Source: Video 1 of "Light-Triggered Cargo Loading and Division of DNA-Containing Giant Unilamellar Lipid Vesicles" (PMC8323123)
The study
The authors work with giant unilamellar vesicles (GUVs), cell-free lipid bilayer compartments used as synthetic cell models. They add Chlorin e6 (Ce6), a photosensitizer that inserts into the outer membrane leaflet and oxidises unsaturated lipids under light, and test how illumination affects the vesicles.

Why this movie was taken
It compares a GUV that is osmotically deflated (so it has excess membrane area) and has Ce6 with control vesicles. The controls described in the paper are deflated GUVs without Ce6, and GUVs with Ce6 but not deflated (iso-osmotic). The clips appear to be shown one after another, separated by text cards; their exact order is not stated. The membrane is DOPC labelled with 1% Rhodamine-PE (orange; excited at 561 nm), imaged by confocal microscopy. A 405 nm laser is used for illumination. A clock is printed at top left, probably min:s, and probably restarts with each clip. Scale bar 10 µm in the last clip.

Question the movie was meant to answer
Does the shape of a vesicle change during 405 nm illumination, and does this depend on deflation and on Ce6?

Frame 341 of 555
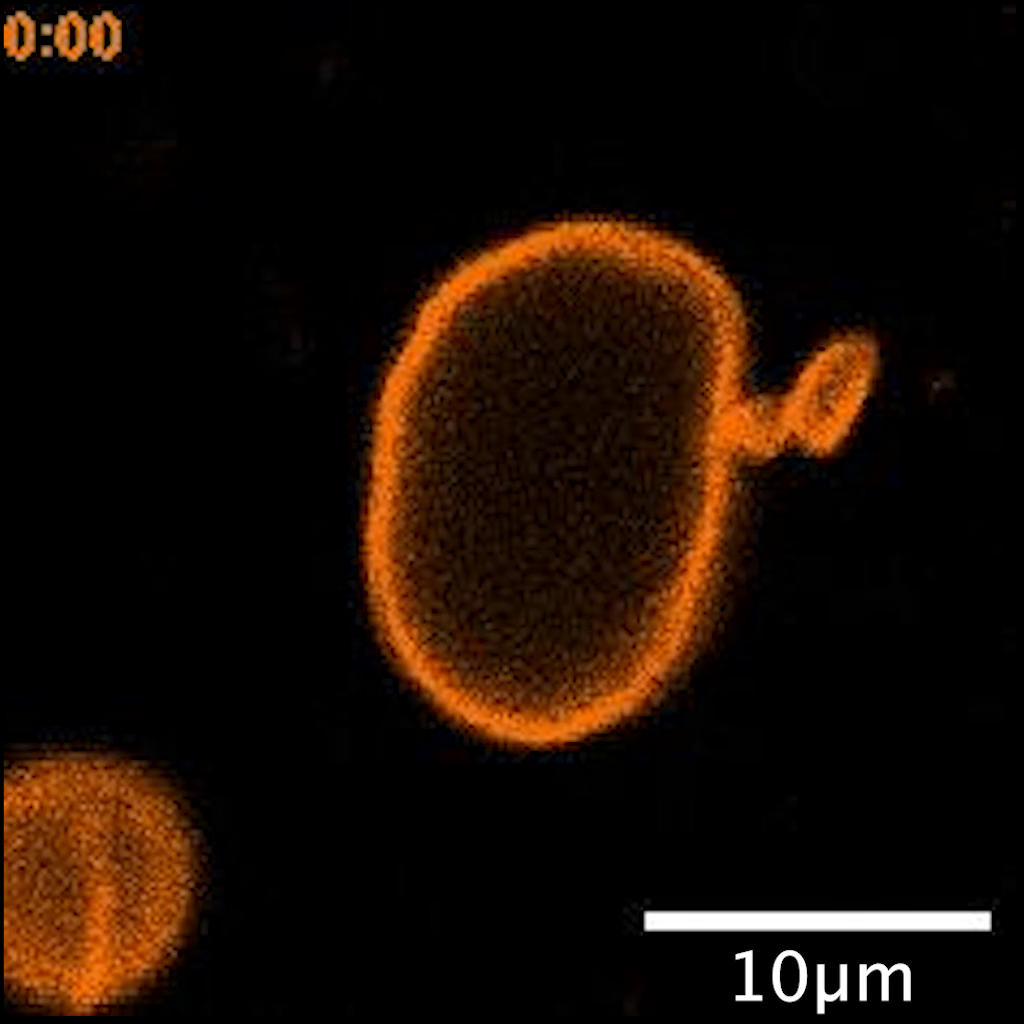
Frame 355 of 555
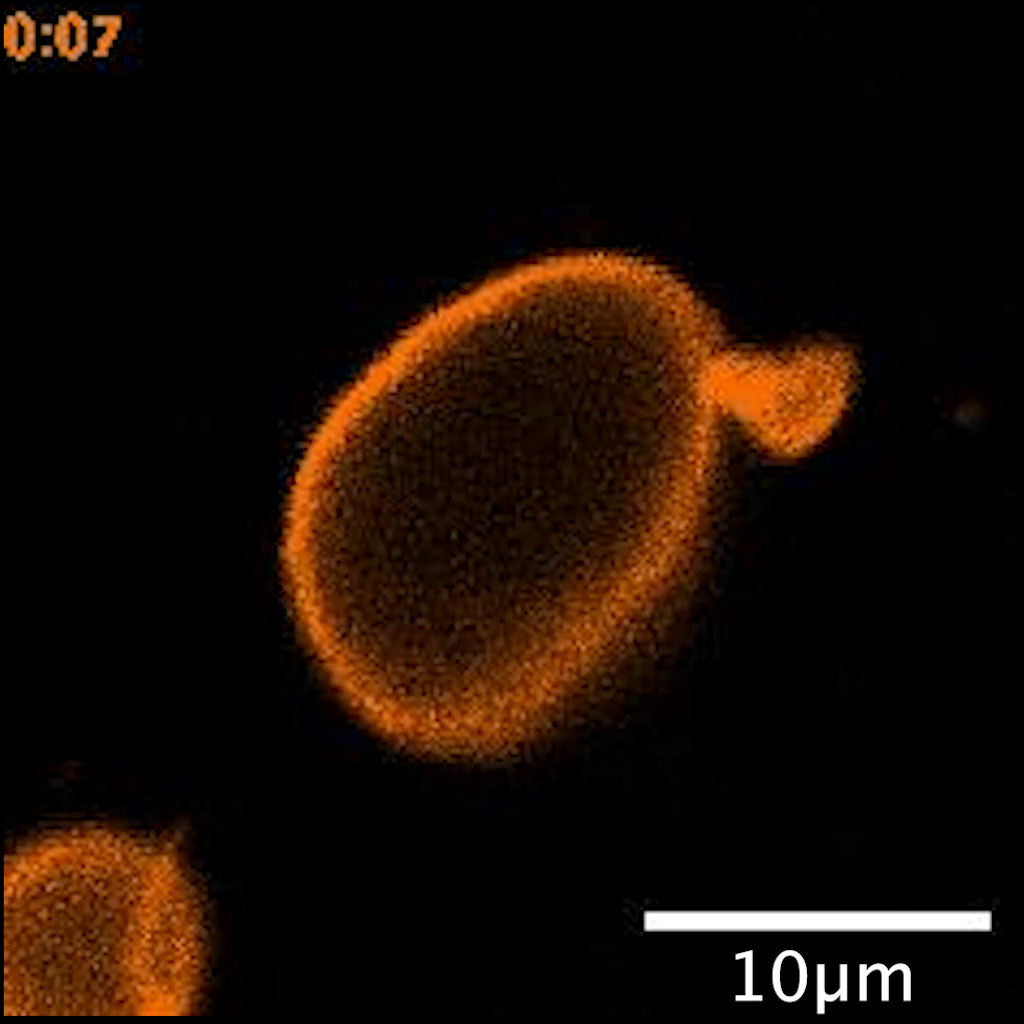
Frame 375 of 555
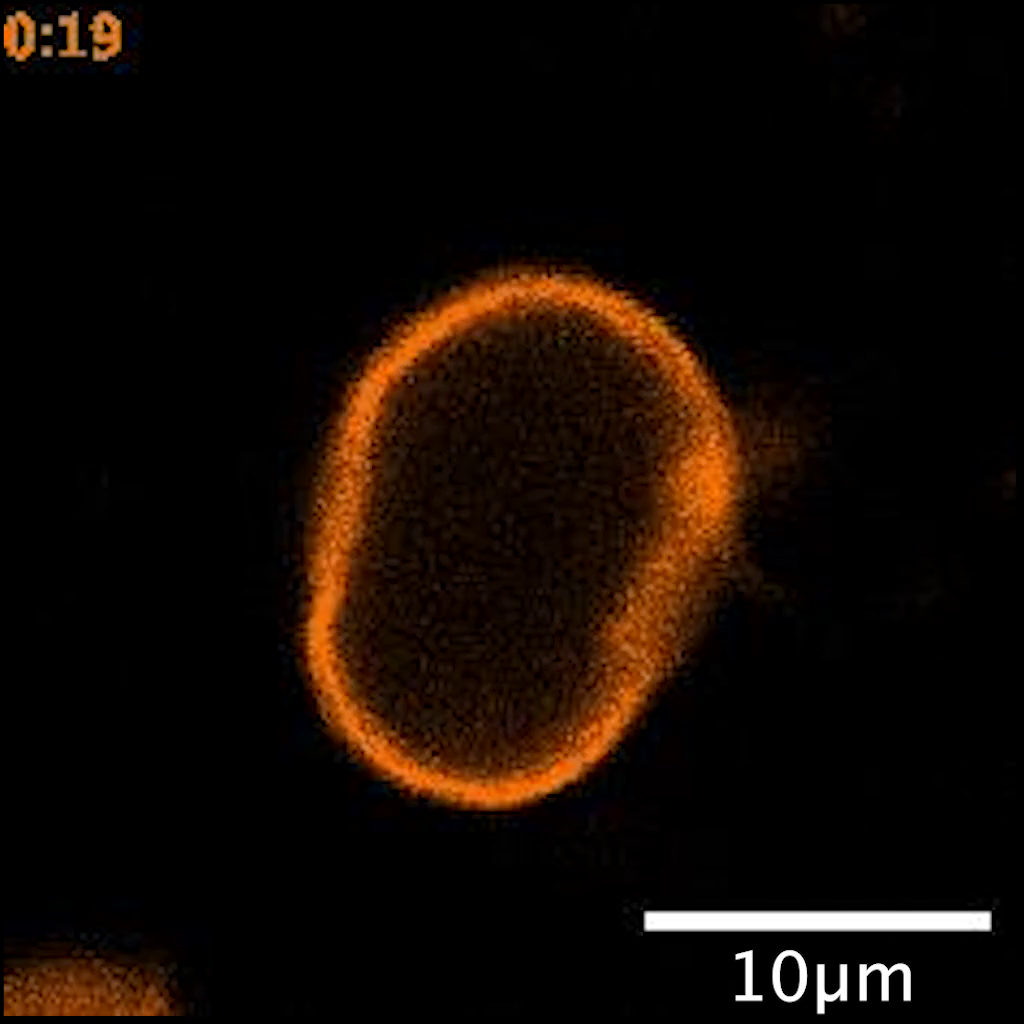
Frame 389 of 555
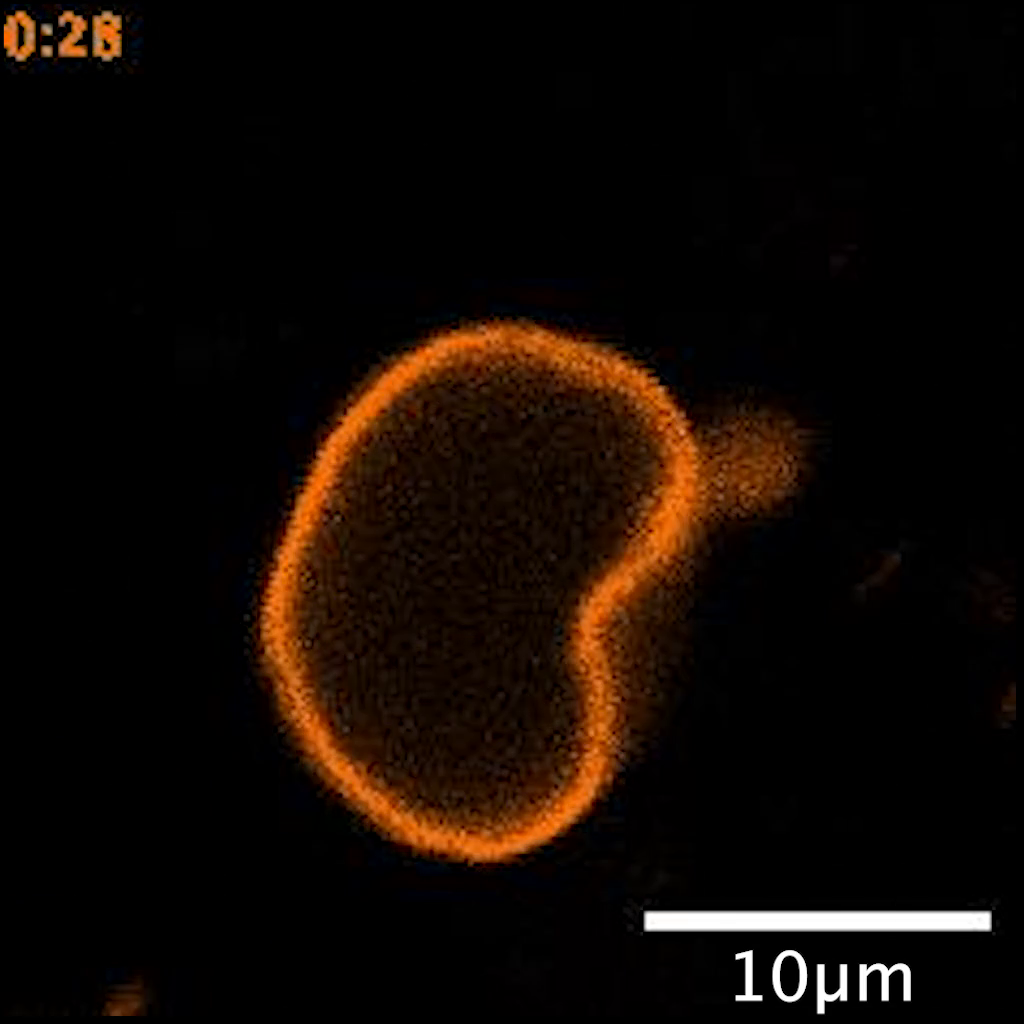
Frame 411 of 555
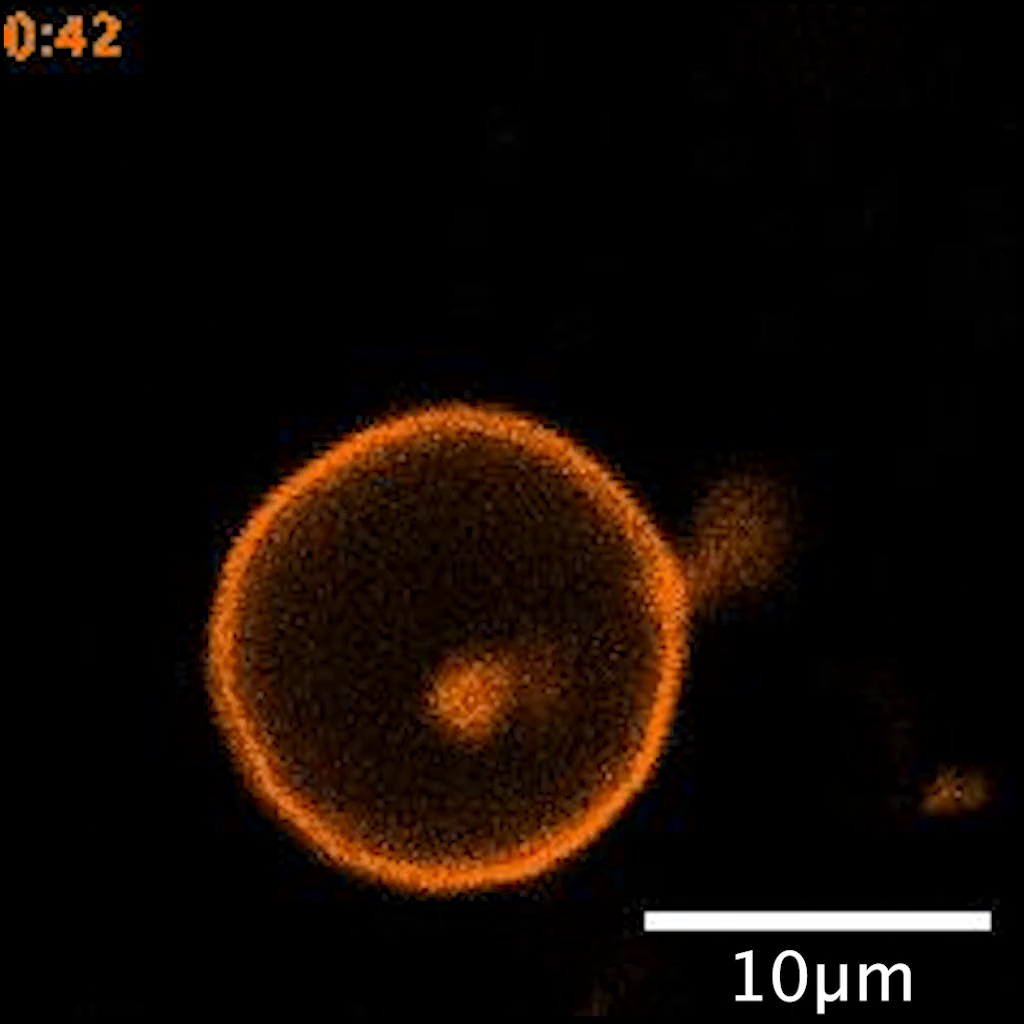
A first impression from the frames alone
A lasting inward pocket forms without photosensitizer. Seen: the flank is nearly straight at 22 s, folds inward by about 2 µm at 28 s, and by 33 s the outline is almost round with a labelled pocket 2–3 µm long just inside that flank. The pocket moves deeper, trails a faint tail and persists to the end of the clip. Other dents in this vesicle that could be followed reopened within seconds. Established: outer-leaflet expansion favours outward buds, so this is the wrong direction for the Ce6 mechanism. Inference: a slack dimple closed into a cup on a tether and stored spare area inside, possibly helped by slight leaflet asymmetry or weak oxidation sensitised by Rhodamine-PE. The main alternative is rotation: the same vesicle was about 14–15 µm across and nearly round at the start of the dark clip, so the round outline may be a face-on view of a dented, flattened body.

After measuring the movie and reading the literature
Slack lipid vesicle turns round around inward pocket
One slack lipid vesicle with no photosensitizer dents on one side and, by the next image, is nearly round with a small membrane pocket inside that lasts to the end of the clip, so its slack has probably moved into the pocket; inward buds of this sort are already known in deflated vesicles.

This is one event in one vesicle, seen in one plane. No z-stack, outside dye or count over vesicles exists here, so an open neck, and any role for light, remain untested.

The vesicle is deflated DOPC without Chlorin e6 under 405 nm light. It has more membrane than its volume needs and is elongated and flickering. One flank is straight at 0:27, dented at 0:28, and at 0:30 the outline is nearly round with a bright pocket just inside that flank. The pocket moves to mid-lumen, shows a dim tail toward the wall, and is there at 0:54.

In 59 of 59 distinct images before the event, relative elliptical mode 2 was at least 0.07, averaging 0.20 in dark and light. It dropped to 0.034 in one interval and stayed at or below 0.015 in 12 of 12 images from 404. Finer modes fell about five-fold. The wall became evenly sharp all round. No object deep in the lumen exceeded 0.19 of rim contrast before; afterwards it was 0.77-1.29 in 11 of 12 images. The pocket appears at the tip of the preceding dent.

The simplest account is that a fluctuation dimple closed into an inward bud that took up spare area. A turned, flattened body should have kept flickering, and the outer bud stays on its side. Some evidence goes the other way: that bud dims after about 404, so the vesicle moved somewhat out of plane, and the section radius rose from 6.13 to 6.59 µm. Area and volume estimates agree only for an assumed third axis.

Light is not shown to matter. One event in two clips of about equal length says nothing, and shape statistics match in dark and light. The paper reports DOPC unchanged by UV without Ce6, in a different preparation.

The paper covers part of this. It reports shape changes without Ce6, and Fig. 3D shows another such vesicle, oval then round, with ring-like buds inside, captioned as storing area. The step itself is not described. PMC10859933 reports the same kind of change in POPC vesicles: flicker ironed out as area folds into inward buds. PMC6081385 finds no preferred bud direction in pure DOPC, which fits an inward pocket beside an outward bud.

What is left as new is a timed single example, dimple to pocket in one image interval. It suggests, from one vesicle, that a Ce6-free control can relax its slack inward.

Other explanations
1. Rotation to a face-on view of a dented flattened body: about 0.08. For: one plane; first dark image 15.9 x 14.3 µm; outer bud dims after 404. Against: mode 2 was at least 0.072 in 59 of 59 earlier images and at most 0.015 in 12 of 12 from 404; higher modes fell about five-fold; outer bud stays at -9 to -33 degrees before and up to 411 and -6 to -15 after; pocket goes 6 µm deep with a tail.
2. Pre-existing internal vesicle or tube coming into focus: about 0.08. For: internal buds pre-exist in Fig. 3D; some z motion. Against: none in 59 of 59 earlier images; appears at the dent tip in the next image; would not explain rounding.
3. Light-driven asymmetry or oxidation by Rhodamine-PE as a needed cause: about 0.07. For: occurs 28-30 s into light. Against: two clips of about 54 s, so one event lands in the lit one half the time by chance; shape statistics alike in dark and light; SI S5 reports DOPC not changed by UV without Ce6, though in SUVs under a lamp and read by mass; outer-leaflet expansion favours outward buds.
4. Re-swelling or area loss alone: about 0.03. For: larger section radius. Against: no pocket expected; Fig. 2D and S4 report constant volume without Ce6 over tens of minutes, in undeflated vesicles.
5. Splice or display artefact: about 0.01. Clock, drift and outer bud continue.
Rivals 1 and 2 could combine with the main reading.

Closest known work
Nearest: PMC10859933 (opened). POPC with 1% Rho-DOPE, 100 mM sucrose inside, 140 mM glucose outside: vesicles turn flaccid and fluctuating, then undulations iron out over tens of seconds as area folds into inward spherical buds and bead-on-string extensions. Same: inward direction, storage of area, loss of flicker, no photosensitizer. Left as new: a single dimple followed to one pocket in one imaging interval, in a slowly deflated vesicle in sucrose that also carries an outward bud (theirs: fast quench, sugar asymmetry, about 17 buds, adhered).
PMC6081385 (opened): DOPC/DOPG vesicles with inward buds and tubes are mostly spherical without visible fluctuations; most pure DOPC vesicles lack protrusions, the rest show no preferred direction.
PMC8785185 (opened): osmotic collapse lowers the barrier to invagination; daughter vesicles form inside after exchange to water.
PMC9224789 (opened): review; azobenzene light-driven invaginations, fatty-acid prolate-oblate-stomatocyte-sphere series.
PMC11187966, PMC6096984, PMC11481189, PMC7021675 (search openings only, not opened): light- or protein-driven, other drivers.

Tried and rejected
Scripts that failed or printed nothing are not used. Mask solidity and areas of a check include bud bases; rim modes replace them. Dent lists of a check are partly bud-base concavities (up to 2.3 µm at frame 356); lumen depths of a check replace them. By lumen depth the 389 dent (1.23 µm) is no deeper than the first dark frame (1.24 µm at 194), so depth alone does not mark the event; that frame was near focus loss and no dent is obvious in view. The contrast rise at 359 (0.19) is out-of-focus wall. Rim width in the lit clip before the event is inflated by that tilt. Bleaching and gain were not interpreted.

